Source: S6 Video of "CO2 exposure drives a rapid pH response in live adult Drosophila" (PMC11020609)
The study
The authors image a genetically encoded pH sensor in the ovaries of living, intact adult female Drosophila, through the ventral abdominal cuticle, and expose the flies to a pulse of CO2. They compare control flies with flies lacking Imaginal disc growth factors (Idgf-null).

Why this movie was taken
It is one of the recordings of control flies (y w;; tpHusion). The fly is glued to a glass-bottom dish that serves as a CO2 chamber, and its abdomen is slightly flattened. The sensor, tpHusion, is expressed ubiquitously and tethered to the plasma membrane. It joins superecliptic pHluorin (green, brighter at higher pH) to FusionRed (magenta, relatively insensitive to pH). Single merged panel. The yellow outline marks the region of main-body follicle cells of an egg chamber where each channel was measured separately. 100% CO2 is turned on at 1 min and off at 2 min. One frame every 15 s, clock 00:00 to 10:00 min:sec. Scale bar 50 µm.

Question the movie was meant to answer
Does the green signal, relative to magenta, change in the follicle cells over the recording, and if so when and how?

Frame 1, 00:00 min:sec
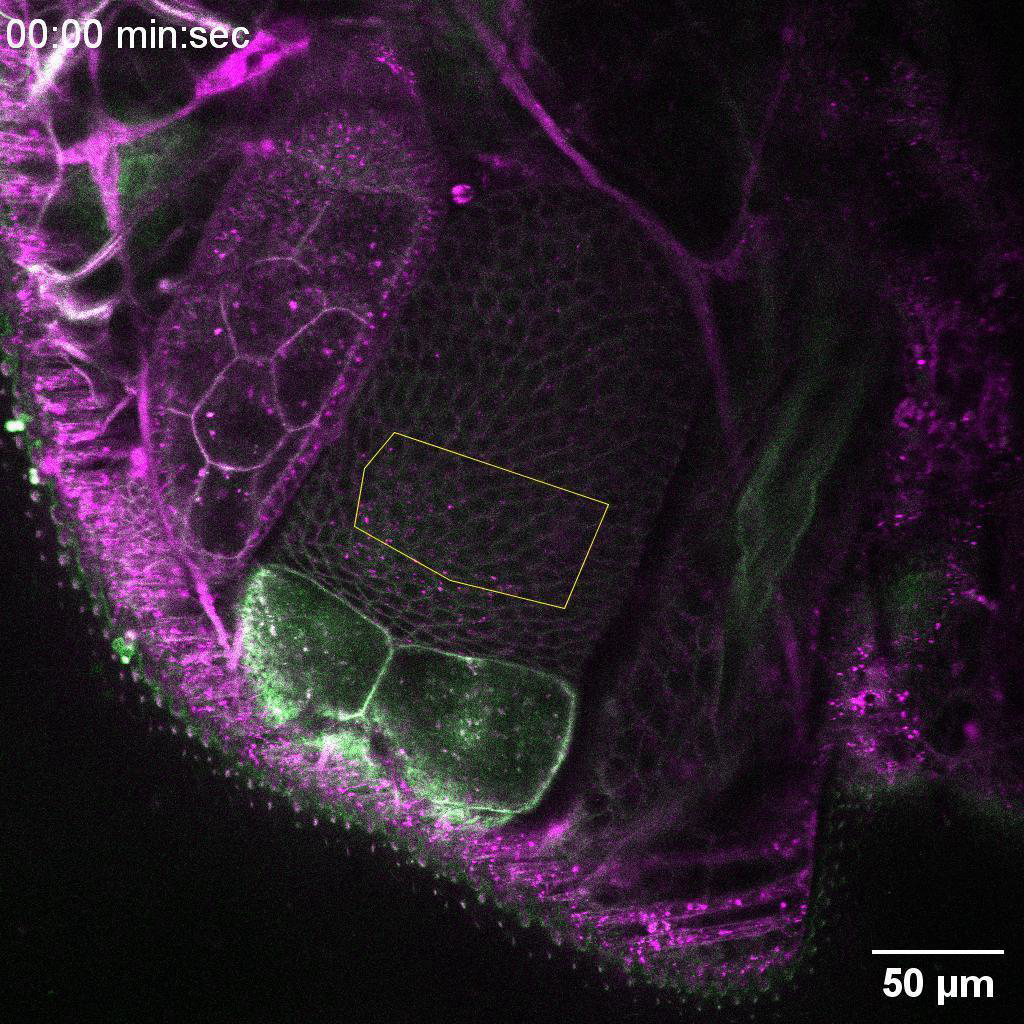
Beneath the ventral cuticle of this living female, egg chambers lie among body-wall tissue and probable muscle and tracheal branches. Each is a germline cyst of one oocyte and 15 nurse cells wrapped in a follicular epithelium, which nourishes the oocyte and later secretes the eggshell. In the outlined chamber we look face-on at main-body follicle cells, a tight mosaic over the oocyte. The two large cells that abut this epithelium, toward the body wall, are most likely the same chamber's nurse cells, so it is probably about stage 10, when oocyte and nurse cells fill half each (PMC6588877). A smaller neighbouring chamber is cut deeper through its own nurse cells, and a small patch of finer epithelium grazes the body wall.

The experiment probes acid handling. CO2 normally leaves through the tracheae; a pulse of it should cross membranes, hydrate with help from carbonic anhydrase and release protons. Acidification would dim pHluorin while largely sparing FusionRed, and recovery would depend on CO2 washout, buffering and acid-extruding transporters.

CO2 is still off, so this is the resting state. Follicle-cell membranes carry faint signal from both fluorophores. FusionRed-dominated puncta are probably acidic endosomes or lysosomes, where pHluorin is quenched. The large nurse cells show much stronger pHluorin relative to FusionRed, which could mean higher pH, but expression, sensor turnover and depth also matter. The merge gives relative, uncalibrated pH.

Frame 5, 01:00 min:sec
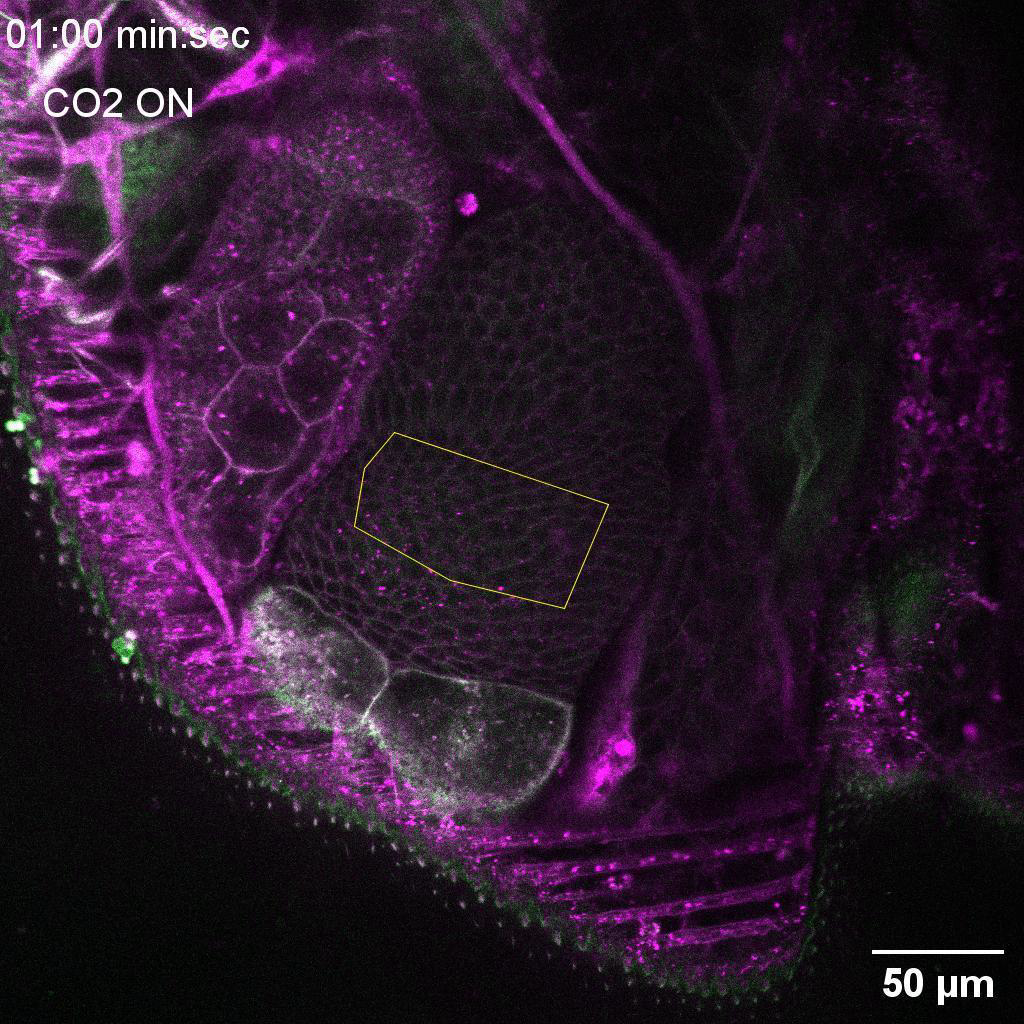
Acid loading has begun, and it is abrupt. For the first 45 s the tissues held their resting balance or became slightly more pHluorin-rich. In the first CO2 frame the large nurse cells of the outlined chamber lose about a third of their pHluorin-to-FusionRed ratio, so their membranes now carry nearly balanced signal. The outlined follicle cells lose about a quarter of theirs while FusionRed barely changes, and the neighbouring chamber's nurse cells lose about 30%. Loss of focus should dim both fluorophores, so a fall in cytosolic pH fits better, and it reaches germline and epithelium together.

The change fits within one 15 s sampling step, consistent with gas moving rapidly through tracheae and across membranes, then hydrating, probably with carbonic anhydrase's help.

The ovary was already moving before the gas. At 00:30 the margins of both chambers are scalloped, and the nurse-cell group shifts 6 to 7 µm per frame, probably through ovarian or body-wall muscle. A FusionRed-rich structure beside the chamber had also moved into view by 45 s, so motion is not only a CO2 response.

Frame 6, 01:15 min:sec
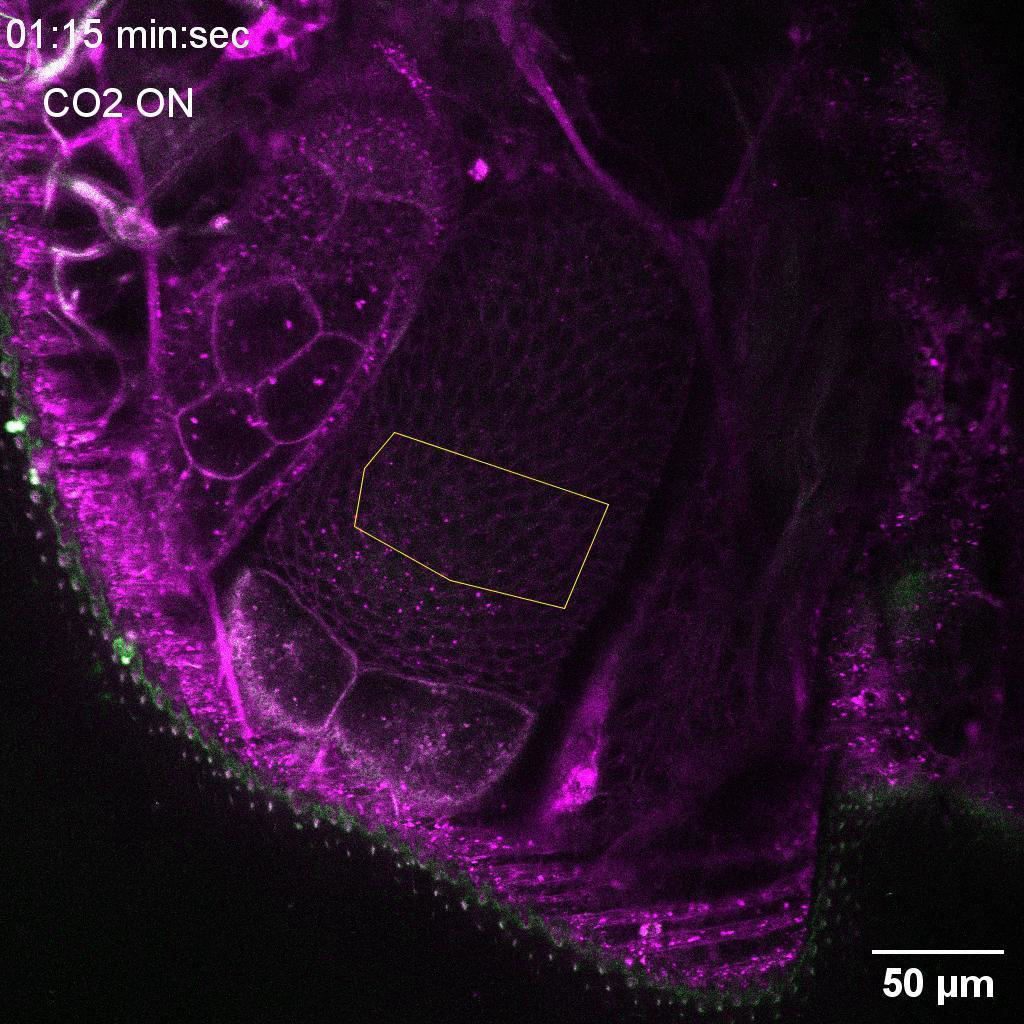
Acidification deepens steeply and spans the ovary. The outlined follicle cells now keep only about a quarter of their resting pHluorin-to-FusionRed ratio: the pHluorin on their borders has largely gone, leaving faint FusionRed outlines and puncta. The chamber's own large nurse cells fall to about a third of rest and the neighbouring nurse cells to a similar fraction, so both sets become FusionRed-dominated. The cuticle keeps its signal in the pHluorin channel, probably autofluorescence, so a general loss of detection is unlikely.

This second step is larger than the first in the follicle cells. Protons are still being generated faster than buffers and acid-extruding transporters can remove them, perhaps as CO2 continues to rise inside the abdomen. One frame cannot show whether pH has reached its floor.

The organs also move: both groups of nurse cells slide toward the body wall, by about 13 µm for the outlined chamber's own, and a dark gap widens beside the chamber, probably through muscle contraction. The outline stays put and therefore samples slightly different follicle cells.

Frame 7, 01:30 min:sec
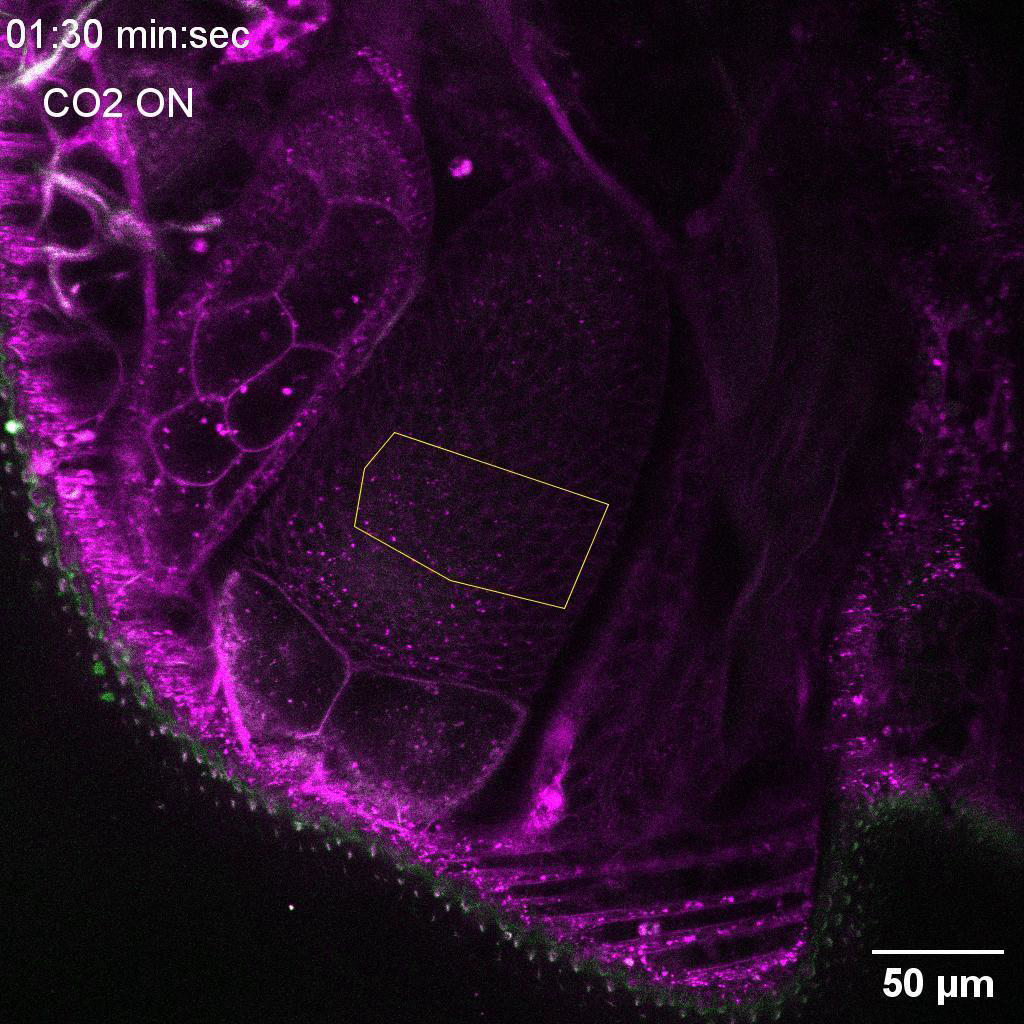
Acid loading continues but the large drop is over: most of the pHluorin loss came in the first two CO2 frames, and this step is smaller. The outlined follicle cells now keep under a fifth of their resting pHluorin-to-FusionRed ratio, with only a few counts of pHluorin above background. The chamber's large nurse cells slip further toward FusionRed dominance, to about a quarter of rest, and the neighbouring nurse cells do the same. CO2 hydration may be nearing balance with dissolved CO2, buffering and acid extrusion, although pHluorin near its detection floor would also look like slowing. No tissue shows recovery under CO2.

The follicle borders blur while FusionRed puncta stand out, so the optical section has probably shifted within the epithelium rather than the cells making new acidic vesicles. A faint, more balanced haze just outside the outline is probably yolk autofluorescence or deeper cytoplasm of the oocyte beneath, not alkalinisation.

The neighbouring nurse cells keep sliding toward the body wall, and body-wall muscle strips are more clearly separated, consistent with continued abdominal movement.

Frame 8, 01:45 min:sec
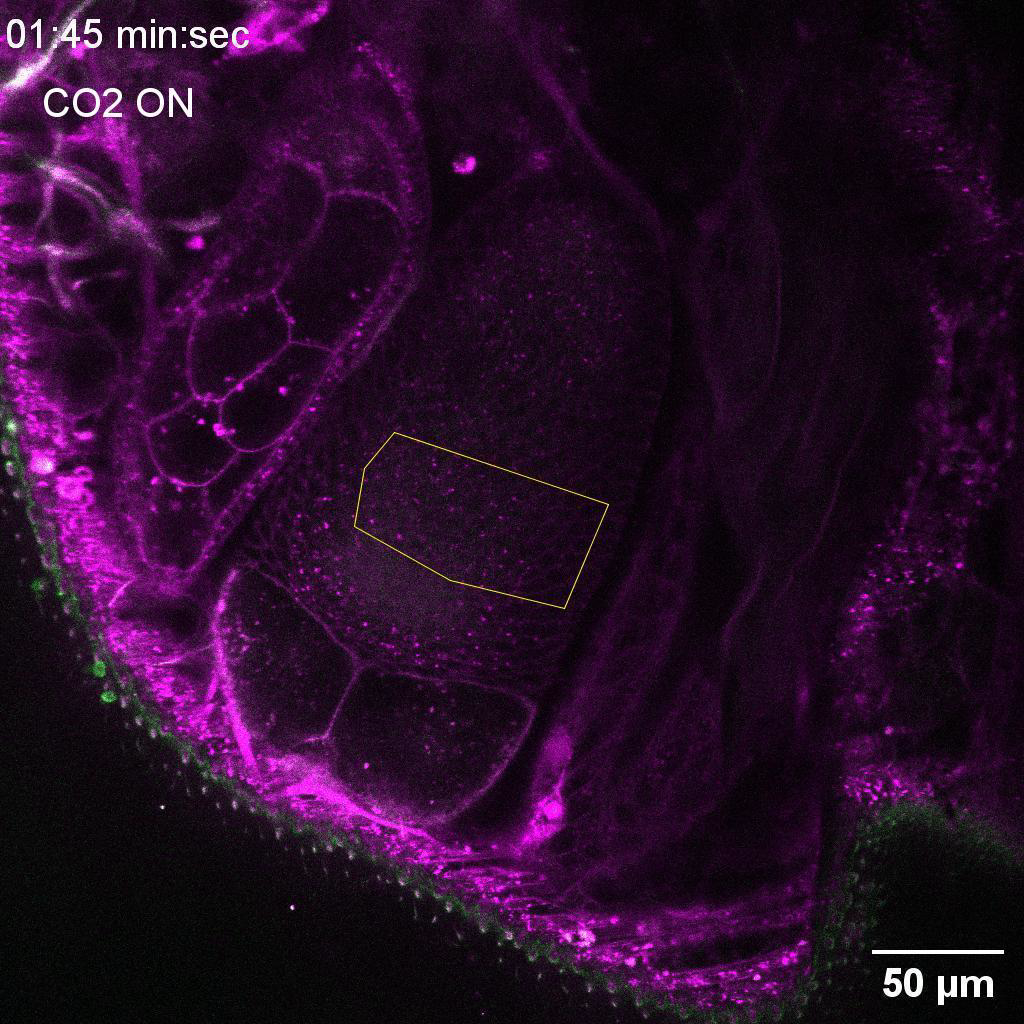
The tissues stay acid-loaded with CO2 still on, and any further fall in pH is small. The outlined chamber's large nurse cells and the neighbouring nurse cells change by only a few percent of their resting ratio, and follicle cells outside the haze sit at about a sixth of rest. No tissue regains pHluorin, so acid extrusion has not visibly overcome CO2-driven proton production, although pHluorin near its floor could hide small changes in either direction.

Most of the visible change is mechanical. The large nurse cells lose their pale surface haze and show darker interiors with crisp borders, as if cut deeper, and the body-wall muscle strips rearrange, so the abdomen has probably shifted against the focal plane. In the outlined chamber, the balanced haze beside and partly within the outline expands as follicle borders fade. This fits the yolky oocyte beneath the epithelium entering the section, and it adds non-membrane signal in the pHluorin channel to the measurement, masking part of the follicle cells' acidification.

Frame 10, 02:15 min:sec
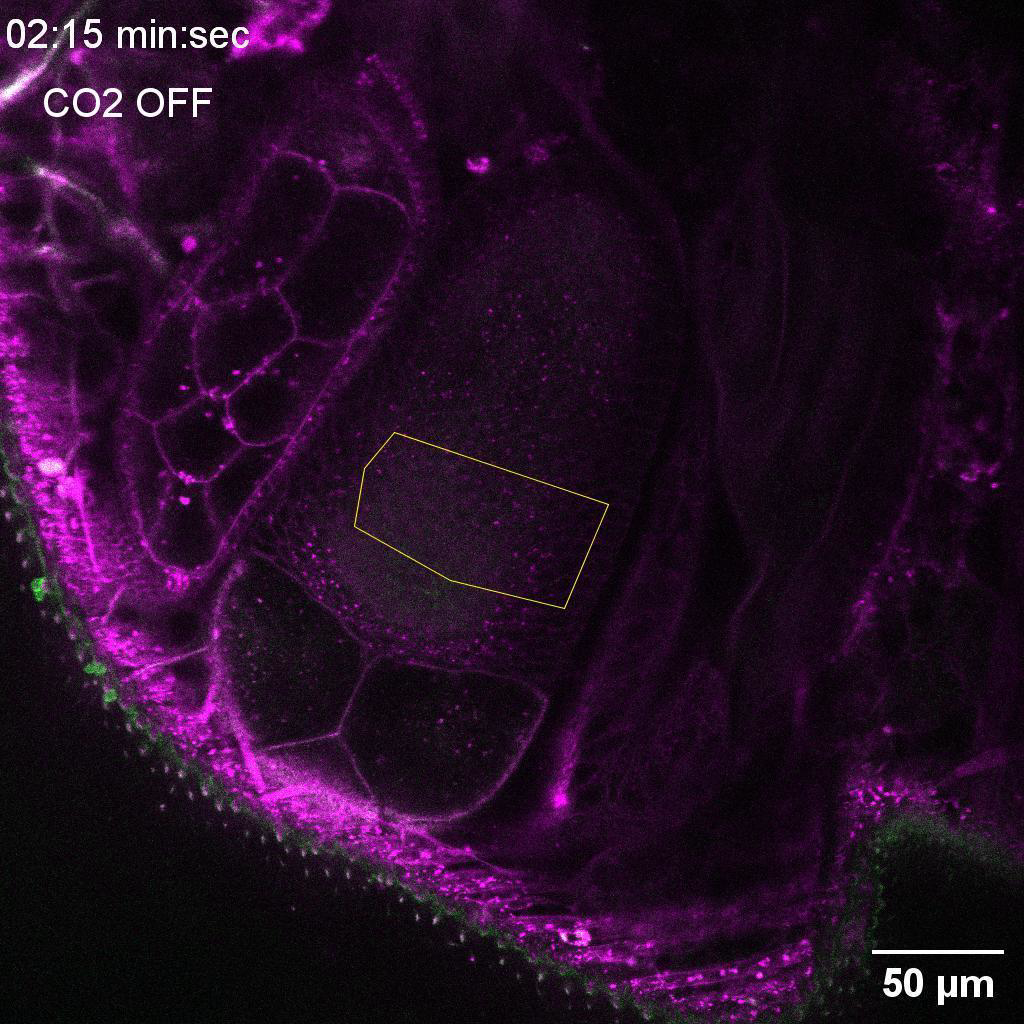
The tissues are still deeply acid-loaded 15 s after CO2 is switched off, but the fall has stopped and the first return is just detectable. The outlined chamber's large nurse-cell borders rise slightly above their lowest pHluorin-to-FusionRed ratio, and so do follicle cells outside the haze, from about a fifth to a quarter of rest. The neighbouring nurse cells barely change. Acid loading was obvious in the first CO2 frame, so the reversal starts far less abruptly. CO2 probably has to clear from the chamber, tracheae and hemolymph before bicarbonate can recombine with protons and leave as CO2; slow acid extrusion could also contribute.

The organs keep shifting through the optical section. A third nurse cell's corner emerges between the first two and the body wall. In the outlined chamber, the balanced haze spreads across much of the outline while follicle-cell puncta thin there and persist around its edge, as expected if the section now cuts beneath the curved epithelium into the probably yolky oocyte. The larger rise inside the outline is therefore partly haze and overstates follicle-cell recovery.

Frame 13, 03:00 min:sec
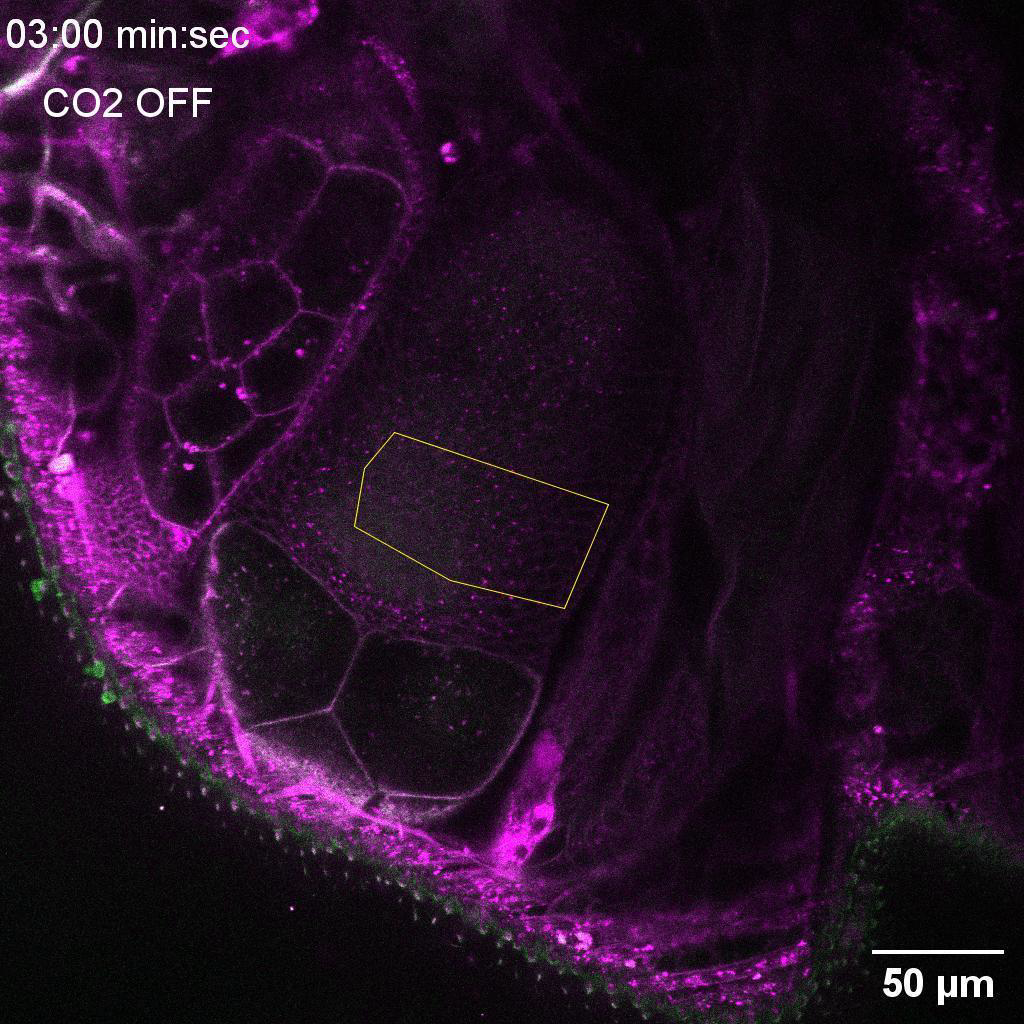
Acid unloading is under way, more gradually than acid loading was, and it runs in parallel across tissues. The outlined chamber's large nurse cells, the neighbouring nurse cells and follicle cells away from the haze have each climbed to about 40% of their resting pHluorin-to-FusionRed ratio. The change is easiest to see in the large nurse cells, most clearly in the third one's tilted surface against the body wall, because their sensor is brightest; the others still look FusionRed-dominated because their ratios start lower. Refocusing alone should brighten both fluorophores together, so a rising cytosolic pH fits better. CO2 washout, which lets bicarbonate consume protons and leave as CO2, probably drives this, and acid extrusion may help.

Follicle borders are still faint, but in the less hazy half of the outline pHluorin has begun to rise. The haze contracts toward one side while FusionRed puncta reappear, suggesting that some epithelium is returning to the section. Both groups of nurse cells drift away from the body wall, partly reversing their earlier slide. Beside them a FusionRed-rich honeycomb of small cells becomes clear, probably the grazed epithelium of a younger egg chamber.

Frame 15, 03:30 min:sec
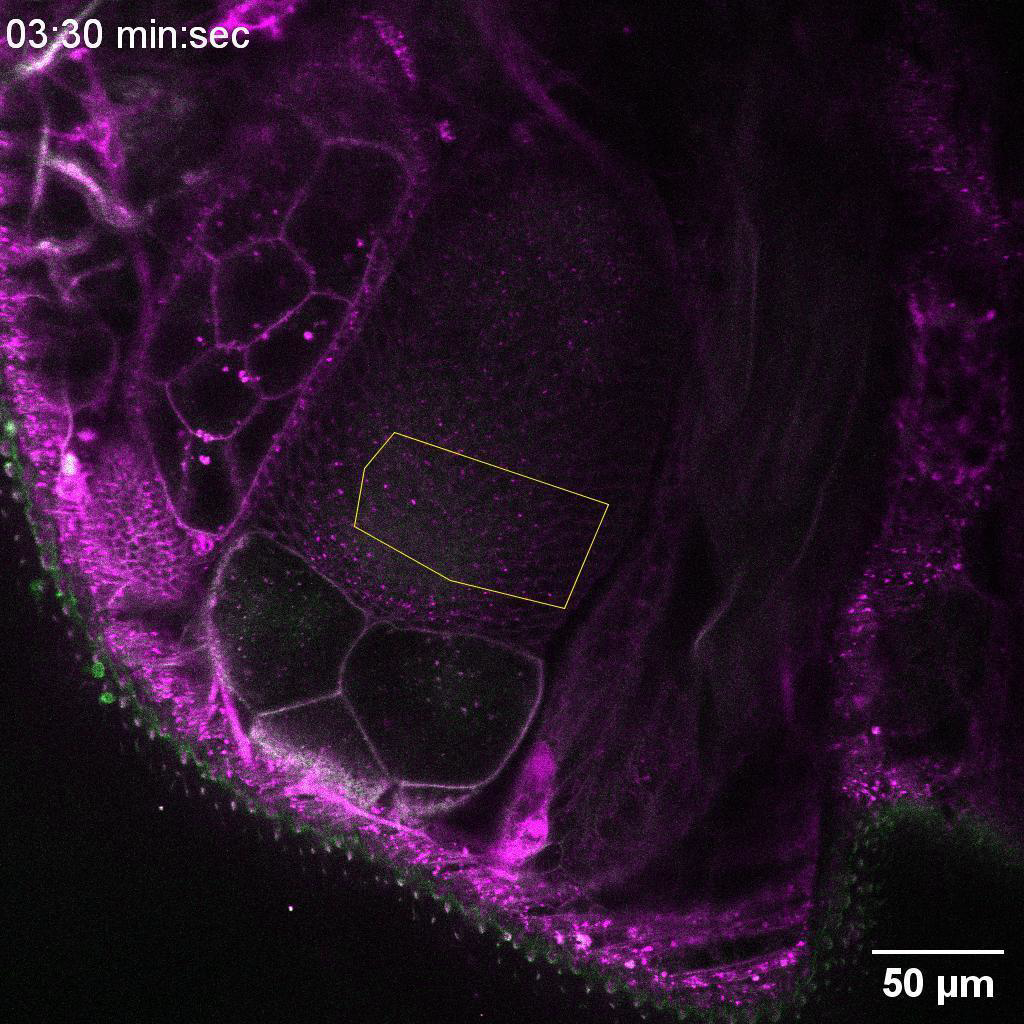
Acid unloading continues gradually, and every ovarian tissue in view is now about halfway back. The outlined chamber's large nurse-cell membranes, including their shared borders, move toward balanced pHluorin and FusionRed signal, at roughly 53% of their resting ratio. The neighbouring nurse cells and the follicle cells away from the haze reach 47 to 49% of theirs. They still look FusionRed-dominated only because they start from a lower resting ratio, so the tissues are not recovering at visibly different rates. The rise reaches crisp internal borders as well as tilted surfaces, which supports a real rise in cytosolic pH over a change in focus.

Ninety seconds after the gas went off, this slow climb contrasts with the drop within one or two frames at CO2 onset, probably because residual CO2 must clear from the tissues while acid extrusion helps.

Within the outline the balanced haze thins as the section re-enters the epithelium, with puncta and faint borders. Its less hazy half also gains pHluorin, so follicle-cell recovery is real though dim. The nurse cells keep drifting away from the body wall, continuing the reversal of their earlier slide.

